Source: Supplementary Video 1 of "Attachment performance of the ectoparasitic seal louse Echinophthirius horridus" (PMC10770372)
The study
The authors examine the leg and claw structure of the seal louse, an insect that lives in the fur of true seals, and measure how strongly live adult lice hold on to seal fur underwater. Lice were collected from harbour and grey seals during necropsies.

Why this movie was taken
It is an example of one force measurement. Cut-off seal fur is held in a clamp in an aquarium of North or Baltic Sea water. A human hair is tied round the base of the louse's abdomen and connected to a force transducer on a motorised stage. The louse is first allowed to grip the fur; the transducer is then moved vertically so that the hair pulls on the louse. Single view, ordinary camera image, no fluorescent markers. The paper does not state the camera angle, so the pulling direction within the image is uncertain. No clock or scale bar is visible in the frames supplied; frame interval and playback speed are not given. Many of the 786 frames are duplicates (about 137 distinct).

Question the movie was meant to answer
How do the louse and the fur respond when the louse is pulled through the attached hair?

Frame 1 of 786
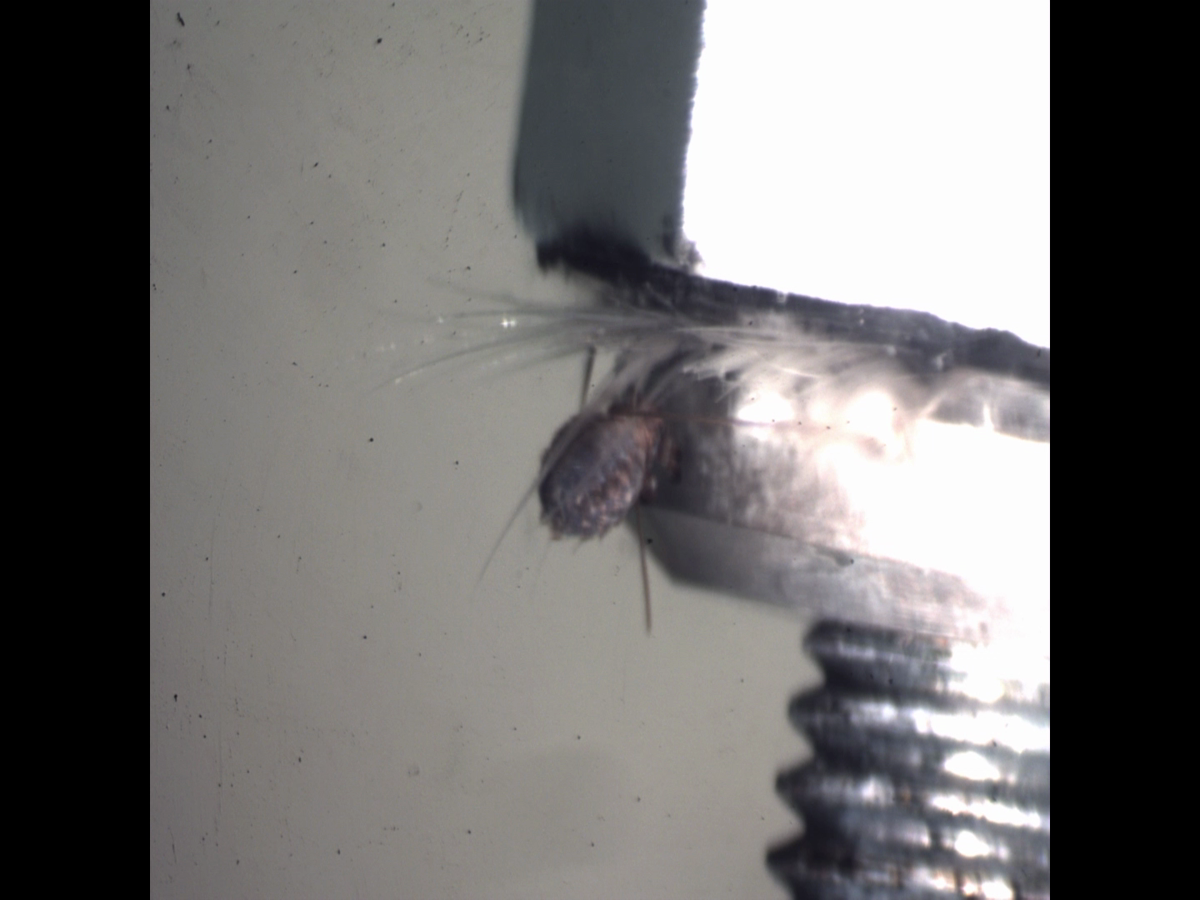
The system is a living clamp: a wingless, blood-feeding louse that must stay on a diving seal and resist water drag and grooming. Other work on the seal louse describes a broad claw that closes a hair against a thumb-like counterpart on the fused tibia and tarsus, with soft pads that probably add friction, and argues that closure needs steady muscle tension rather than a passive lock [PMC12749021]. Load then passes from the body through the legs and claws into the fur, so the hold depends on claw closure, cuticle strength, friction along the hair, and the hairs' own stiffness and anchorage. The experiment will load this chain through a human hair tied at the base of the abdomen.

At this moment the louse sits among the fur at the clamp's edge. Its broad, segmented abdomen projects away from the clamp, and its front end and legs probably lie toward the fur, although individual claws cannot be resolved. Pale hairs converge on its upper side, while others fan out freely, which fits a grip on only some of the hairs. The thin reddish line leaving the fur-side end of the body, and perhaps the straight strand projecting below it, probably belong to the tether; the dark strand above may be a fur hair. A single frame cannot show whether the tether is already taut, or whether the legs are actively pulling.

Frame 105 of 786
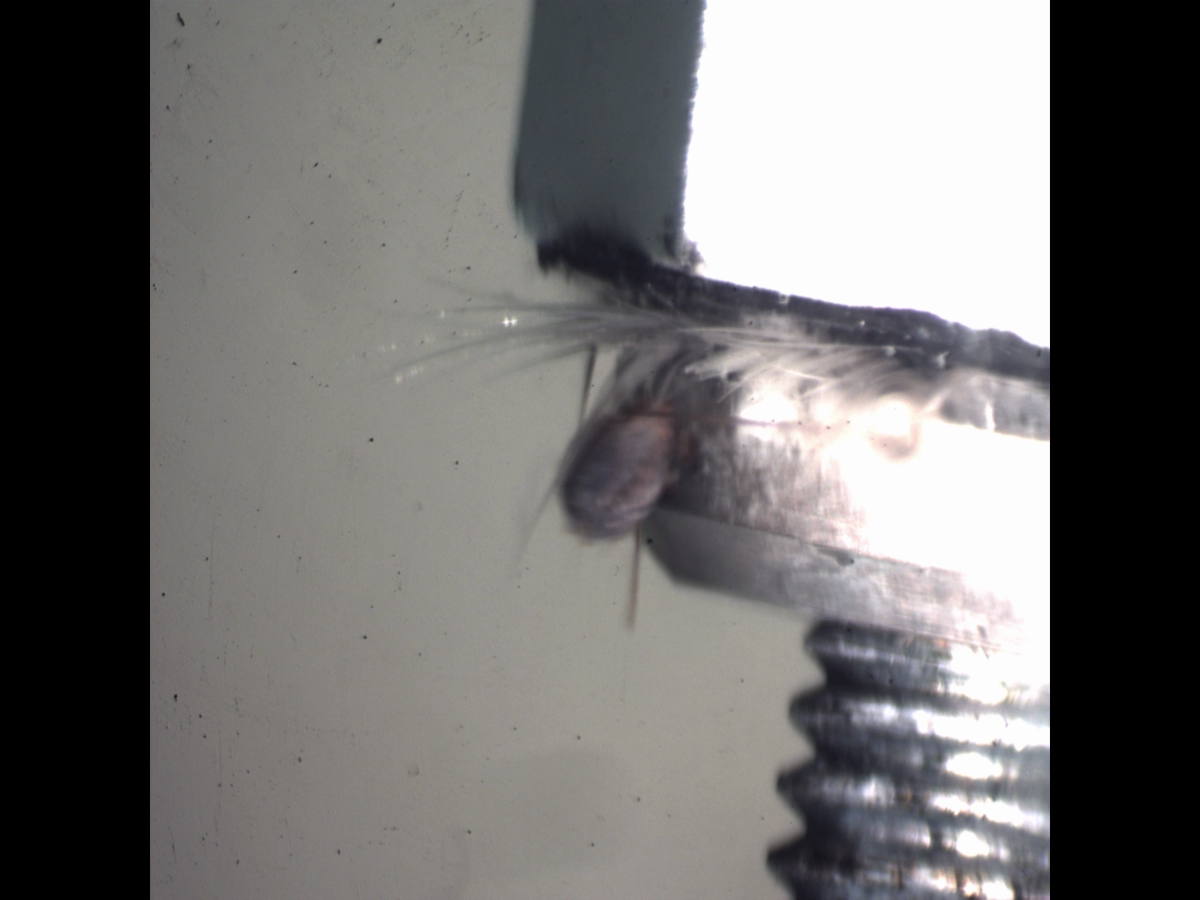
The louse keeps its hold while its body begins to shift, the first visible sign that the clamp of claws and fur is being disturbed. Until about frame 88, the animal and fur show no clear change, so the louse rests without visible stepping or regripping; repeated frames make that pause hard to time. By frame 105 its abdomen has swung toward the metal clamp and blurred while the clamp edge stays sharp, so the louse is moving, shifting in depth, or both.

The pale hairs meeting its upper side and the long hair beside the abdomen shift with it, whereas the free fan barely moves. This supports a grip on only some hairs, which bend and let the body move without visible release. The dark strand below also tilts, so the tether is probably taking up load and turning the abdomen around the held front end. A leg movement by the louse itself could look similar; one displaced position cannot separate the two.

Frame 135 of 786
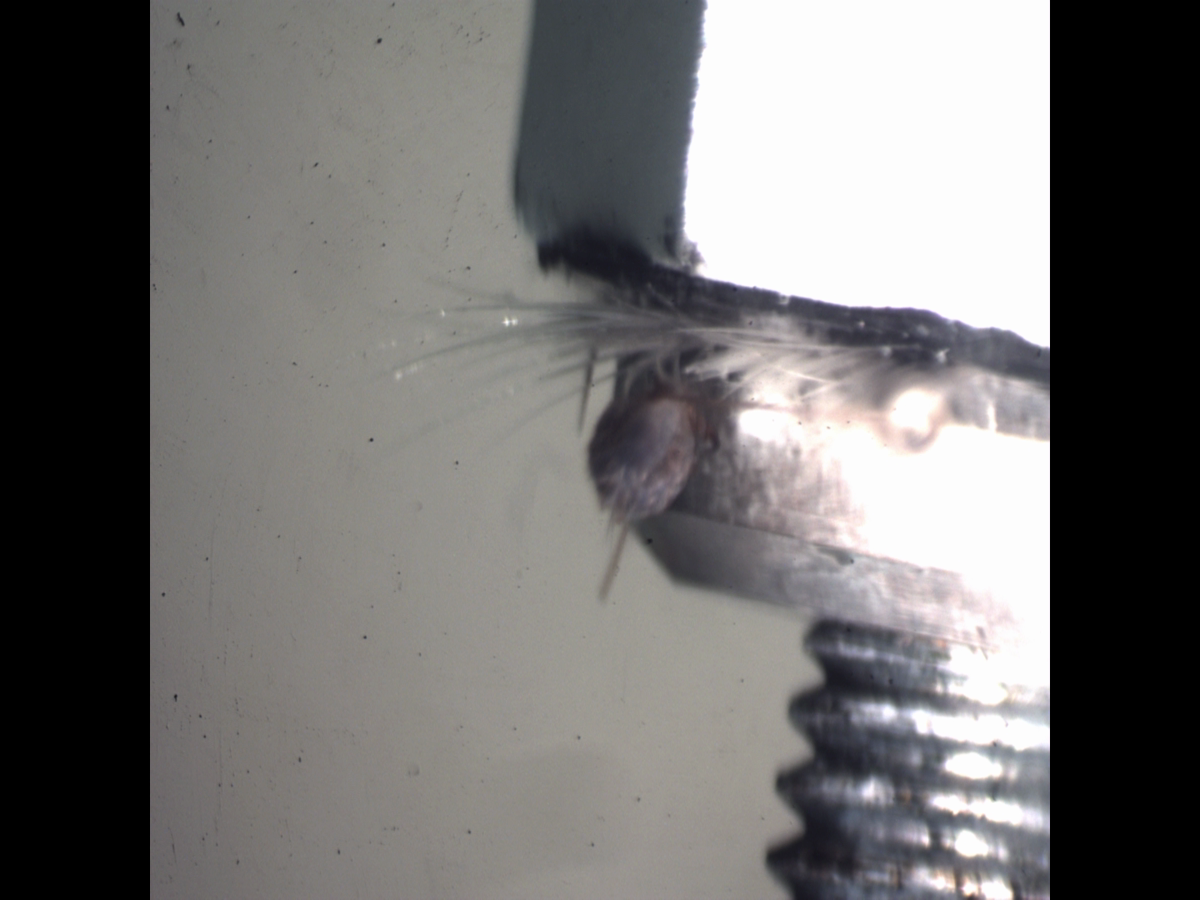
The louse stays anchored while its body swings about the held end, so the load is being absorbed by rotation and bending hairs rather than by visible release. The swing is still gathering speed: between frames 105 and 135 each new image, one about every 15 frames, carries the abdomen roughly a tenth of its length closer to the clamp and fur, and its surface is streaked roughly along that path. It therefore has not yet found a balance between the pull and the claws' hold. The abdomen also looks shorter and rounder, with bristles visible at the rear, which fits tilting in depth better than true shortening.

The reddish line and the blurred, round bead at its far end move the same way as the body, supporting their being tether. The strand below swings with the rear, as a loose tether end would, but the dark strand above barely moves, so it is probably a fur hair. The pale hairs that lay along the abdomen no longer do, and faint hairs appear lower in the fan: one or more have probably slipped off the body and sprung back, though a change in depth could look similar. Any leg contribution remains unresolved.

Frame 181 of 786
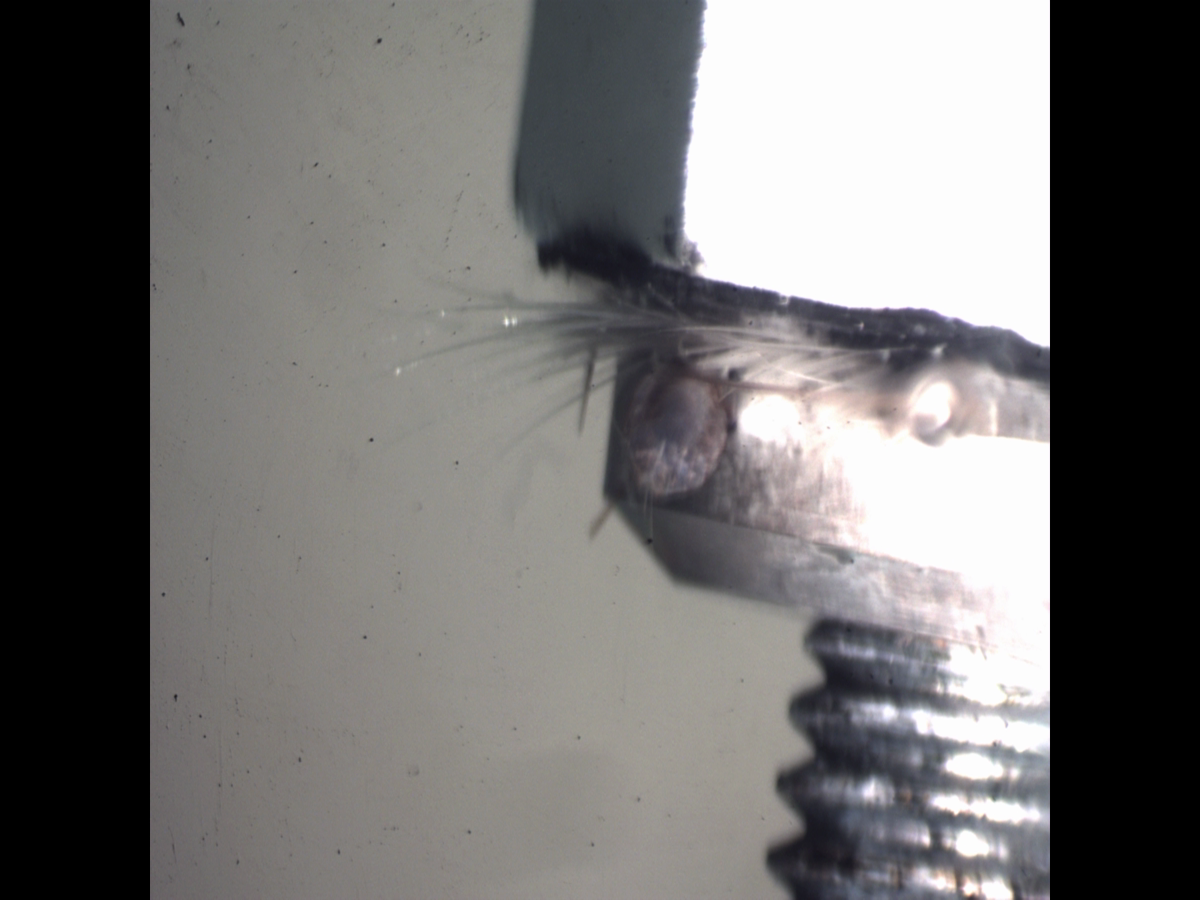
The louse still holds as the same swing carries on without a pause: its body is drawn farther along the clamp face and closer to the fur. The movement now starts to slow, the step between new images falling by about a third, so the yielding parts of the chain may be stiffening as they take up load. The abdomen exposes the clamp edge it had covered and looks rounder, with its bristled rear coming into focus as the motion eases, so it is probably still tilting.

The reddish tether and its bead travel the same way as the louse, which favours an outside pull over walking, though leg movements remain unresolved. Most of the free fan stays still, while the hairs between the front of the body and the clamp become shorter and more hooked, so the disturbance is local to the probable grip. Those hairs may be bending or pivoting at the claws, or sliding a little through them; the contacts are too hidden to tell. The rear strand keeps turning with the body, as a loose tether end would, although only its outer part now shows clear of the dark clamp.

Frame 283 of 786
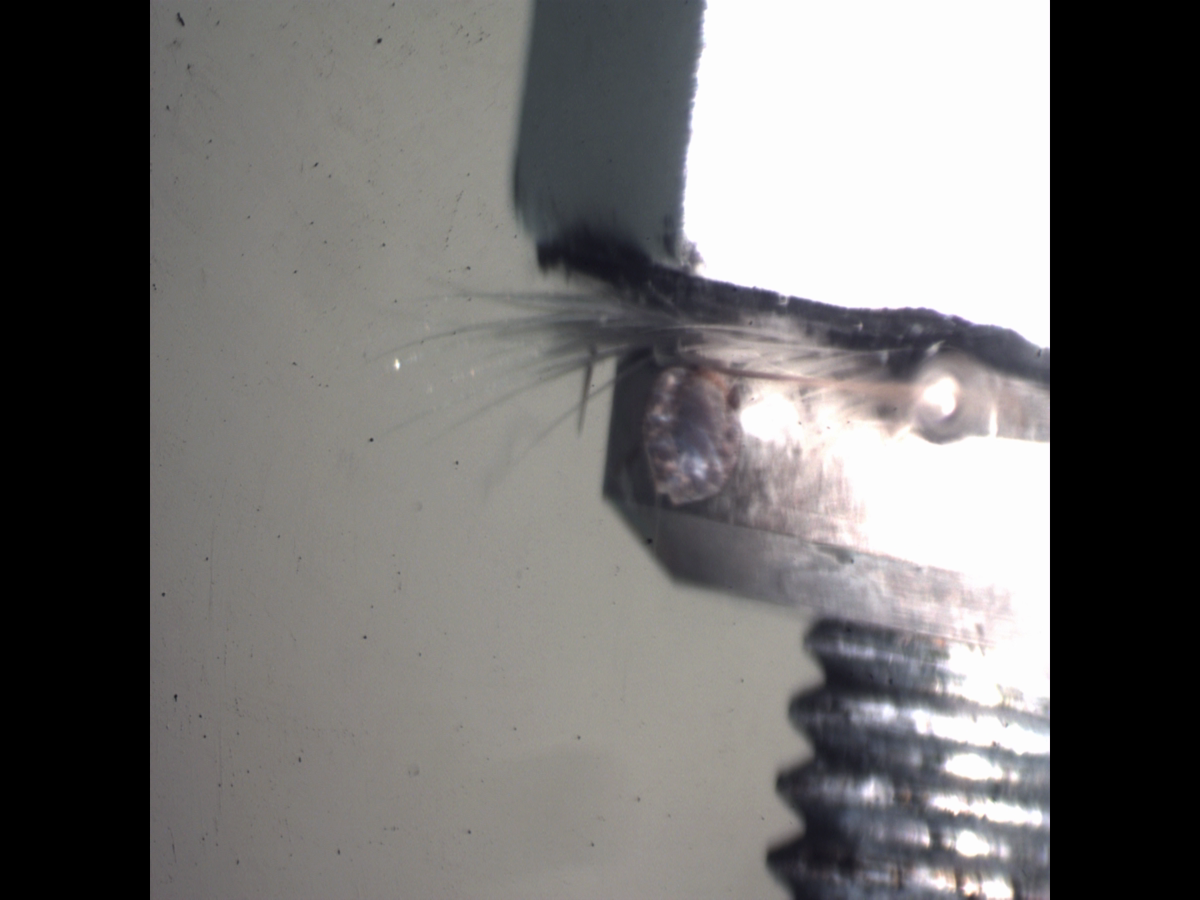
The louse keeps its grip, and its early swing dies away into slow creep, so the clamp of claws and fur has probably stiffened under load without visible release. From about a tenth of an abdomen length per new image before frame 181, its movement falls to about a fortieth by frame 283, and the tether's bead slows with it. Easy compliance, such as tether slack and loosely bent hairs, is probably used up, leaving the gripped hairs, legs and claws to carry the pull. Meanwhile the abdomen gradually becomes narrower and longer again, with its bristled margin in sharp focus, which fits rolling or tilting rather than stretching of the cuticle.

The reddish tether still runs straight from the fur-side end of the abdomen, the expected site of the knot, so it is probably taut. The rear strand is drawn past the clamp's edge and out of view by about frame 249, which fits a loose tether end linked to the louse.

Some fan hairs also change position, so the disturbance may now reach beyond the local hairs. Probably they flex or pivot as load is redistributed among the gripped hairs, though slight slip through hidden claws would look similar. No stepping is visible.

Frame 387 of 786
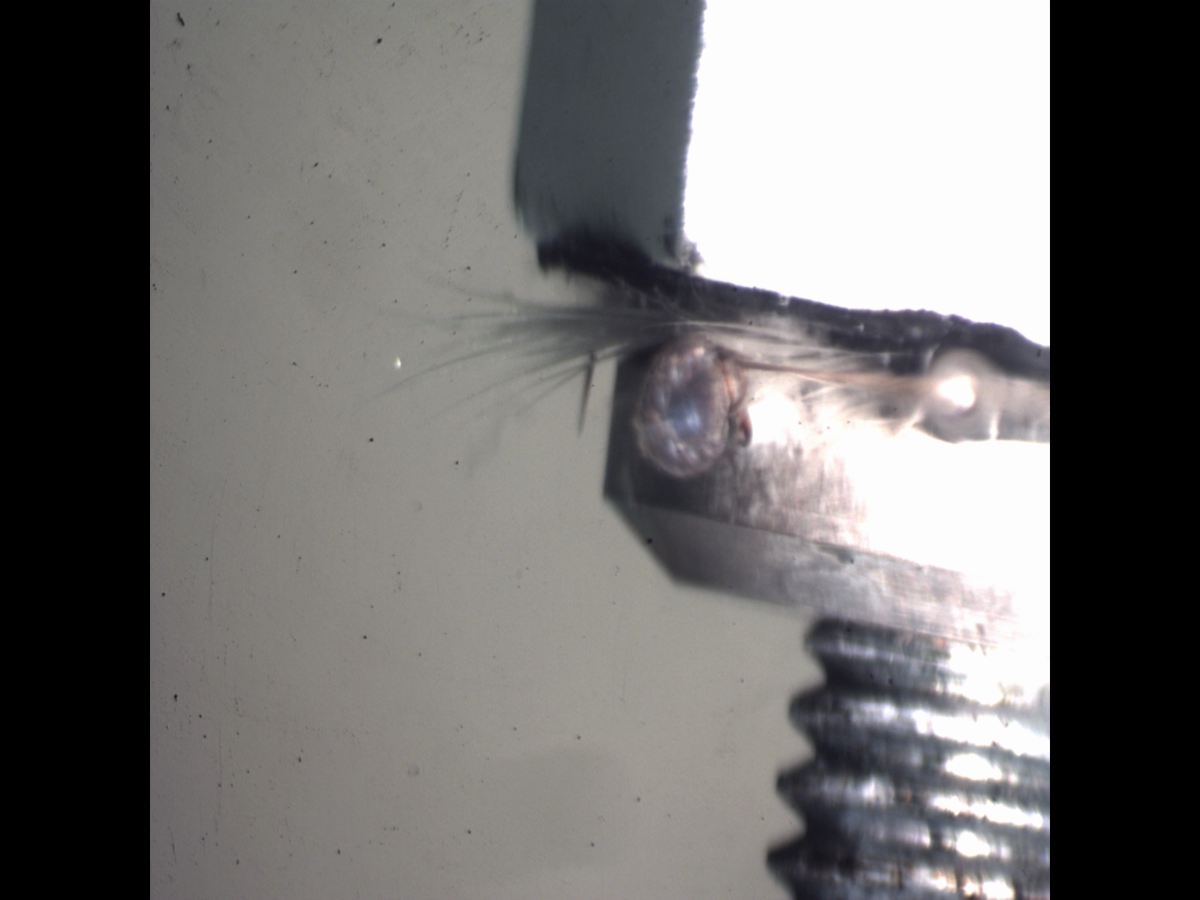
The louse still holds, but its slow creep is broken by one abrupt turn, the largest single movement since the early swing. Up to about frame 385 the abdomen only creeps toward the fur, as expected if gripped hairs and leg joints are giving slightly, and the tether's bead slowly draws away. In the next image the abdomen lies farther toward the clamp's free end and closer to the fur, and looks a little shorter and rounder. Its sideways shift is opposite to the bead's drift, so simple dragging along the tether cannot explain it. More likely the pull has swung the abdomen about the held front end, turning it more end-on; an active leg push is also possible. A hair slipping at one hidden claw could have triggered the turn.

The turn exposes more of a dark, reddish-brown projection beside the abdomen, probably a leg or part of the front body. If it is a leg, it seems to hold no hair, leaving the load to other claws. The lower fan hairs thin out and the fan narrows, so hairs are probably being drawn in or moving in depth, but release remains unproven.

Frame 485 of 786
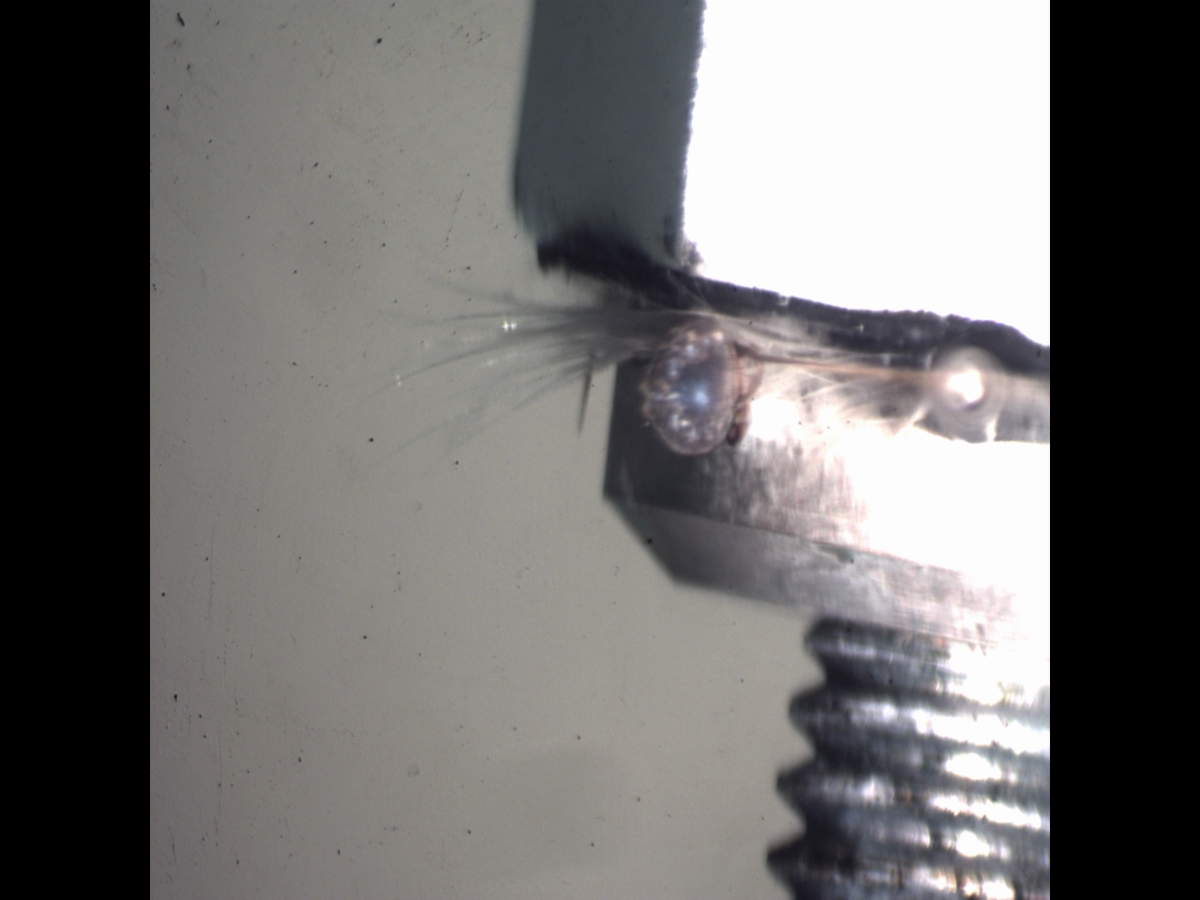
The louse remains held under what is probably a sustained pull, and the abrupt swing seen by frame 387 gives way to slow creep. Its abdomen edges toward the fur and later also drifts the same way as the tether's bead, so the body again follows the pull. The tether still runs straight from the louse, with no sign of slack. The marginal bristles come into sharper focus while the outline shrinks only slightly, which fits further tilting in depth.

The dark projection beside the abdomen moves with the body, without visible stepping or regripping, in keeping with reports that seal lice become motionless on contact with water [PMC12749021]. Any leg contribution to holding is therefore probably steady claw closure, though the claws remain hidden.

The free fan spreads again, and its lower hairs gradually reappear. Its narrowing at frame 387 was therefore at least partly reversible, which favours bending or a depth change over permanent drawing-in. Gripped hairs and leg joints are probably yielding gradually; slight slip along the hairs would look similar.

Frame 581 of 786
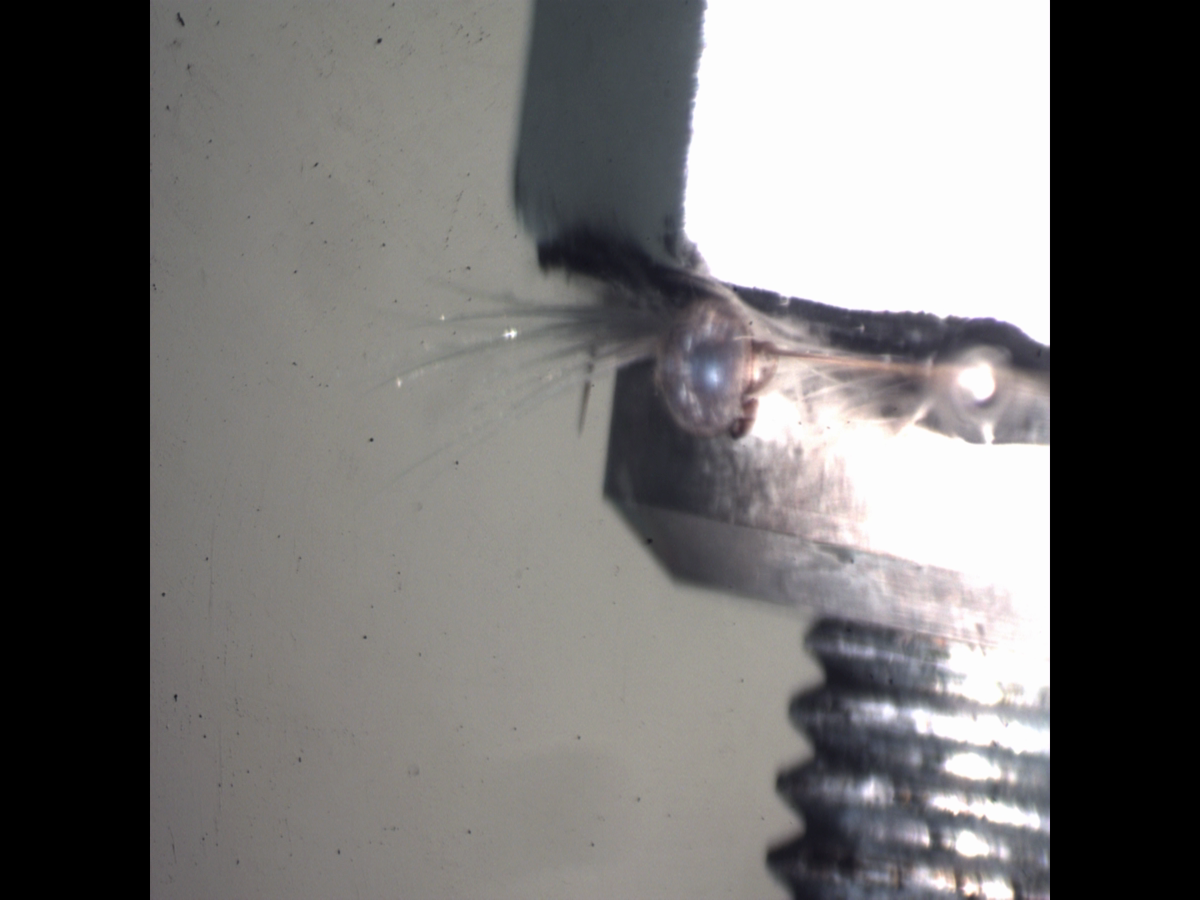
The louse still holds, and its slow creep gives way to one faster yield, as if the claw-and-fur linkage has shifted a little under continued load. The abdomen creeps steadily toward the fur from frame 485 to about 565; the next image, at frame 581, carries it about twice as far as each step before. The tether stays straight and its bead moves the same way by a similar amount, which favours pulling over walking. The bright flecks on the abdomen are drawn out into short streaks, so the body is probably caught in motion, and the softer bristles need not mean a roll.

Hairs above the louse arch over its body and are pressed closer to it, so the pull is probably bending them further. A gripped hair slipping through a claw, or one claw letting go while others hold, could also produce such a step. The dark projection now shows a hooked outline, supporting a leg, though no hair is visible in it. The lower fan hairs are clearer again, without obvious detachment.

